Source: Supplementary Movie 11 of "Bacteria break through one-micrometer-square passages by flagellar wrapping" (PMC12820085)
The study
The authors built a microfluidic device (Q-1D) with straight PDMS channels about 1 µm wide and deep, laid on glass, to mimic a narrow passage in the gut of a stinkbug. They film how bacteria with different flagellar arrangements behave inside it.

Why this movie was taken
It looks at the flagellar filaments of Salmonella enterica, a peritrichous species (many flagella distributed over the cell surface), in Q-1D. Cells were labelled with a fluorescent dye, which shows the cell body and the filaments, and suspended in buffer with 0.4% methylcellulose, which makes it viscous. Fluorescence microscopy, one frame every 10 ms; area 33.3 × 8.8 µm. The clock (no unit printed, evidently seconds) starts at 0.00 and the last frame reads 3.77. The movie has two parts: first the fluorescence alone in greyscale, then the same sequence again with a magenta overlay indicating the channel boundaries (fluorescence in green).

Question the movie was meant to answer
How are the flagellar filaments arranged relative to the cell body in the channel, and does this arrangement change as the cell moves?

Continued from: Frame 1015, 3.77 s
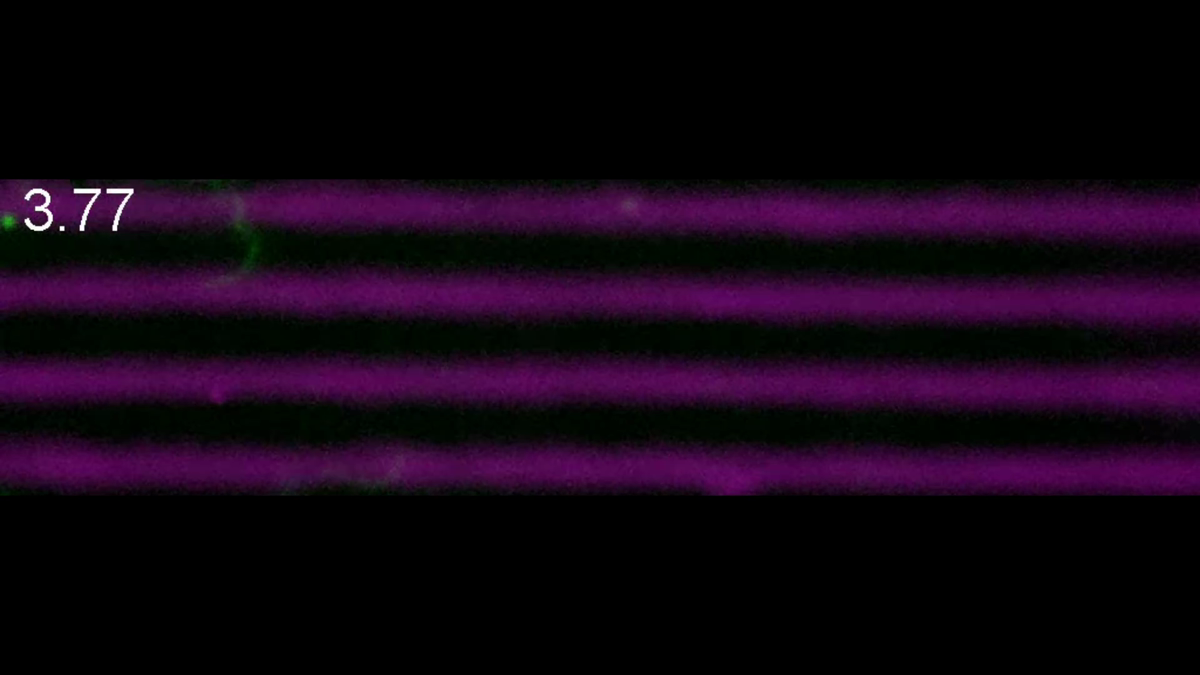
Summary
*Salmonella* swims by rotating several helical filaments, each turned by a motor, which gather into a bundle behind the body. The study cell was inside a lane about 1.4 µm wide throughout, as the replay's wall overlay shows. It ran at roughly 20–25 µm/s, pushed by a bundle 6–7 µm long. The bundle repeatedly frayed and regathered (0.13–0.37, 0.65 and 2.60–2.88 s on the clock) without a change of heading. Twice the cell reversed, stopping at about 0.93 and 1.98 s: its filaments spread past the body along both flanks, caged it briefly, then regathered behind the opposite pole. The body kept its orientation through both reversals. Several motors probably switched, though rotation itself was not resolved. The filament waves stayed about 1.1 µm long in runs and in the strands still trailing during the second reversal, so no change of helical form was detected. The cell then ran with its bundle trailing and left the view by about 3.6 s. The replay is the same event, not a second observation.

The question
The movie answers this for one cell. During runs, most visible filaments trail behind the body as a loose or tight bundle (0.00, 0.37, 2.38 and 3.20 s on the clock). The arrangement does change: strands splay and regather during runs, and at each reversal they shift to the opposite pole, so the bundle again trails (0.88–1.20 and 1.88–2.20 s). Filaments surrounded or led the body only for about 0.1–0.2 s during these handovers; I saw no sustained bundle ahead of the body or lasting wrapping around it. However, body glare would hide filaments lying against the surface, and there is no unconfined comparison. It cannot show how typical this is or what confinement itself changes.

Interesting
1. Filaments cross the marked walls and return (0.18, 0.42, 0.65, 1.88–2.38 s), and an unseen neighbour's filament probably does too (3.55–3.77 s). In the study's Movie S12, a *C. insecticola* filament also extends over the marked wall. A thin gap between PDMS and glass could admit filaments but not bodies. Moderately sure; overlay error or defocus could contribute. Test with fluorescent beads of graded size, confocal sections or bonded channels.

2. Speed depends only loosely on bundle shape: it dropped to about 15 µm/s as strands first bowed out (0.15 and 2.60 s), but stayed near 20 µm/s or above during other splays (0.65, 2.72 s). A few coordinated filaments may supply enough thrust, or the walls may help. Low to moderate confidence. Test by tracking speed and filament spread in many cells, with varied flagellar number.

3. A tumble, which normally reorients the cell, here becomes a straight reversal. Walls may turn random reorientation into back-and-forth searching; in the study's Movie S5, many *Salmonella* in such lanes also move back and forth. Fairly sure for this cell, less so in general. The motors' part is unproven: the 1.1 µm waves are closer to the curly form (1.3 µm in *E. coli*, whose curly cells swim back and forth [PMC7522084]) than to the normal form, and jammed *E. coli* can re-bundle at the other pole without motor switching [PMC7326100]. Test with smooth-swimming *cheY* mutants: if they still reverse in the lane, switching is not required. Wider channels would test the walls' role.

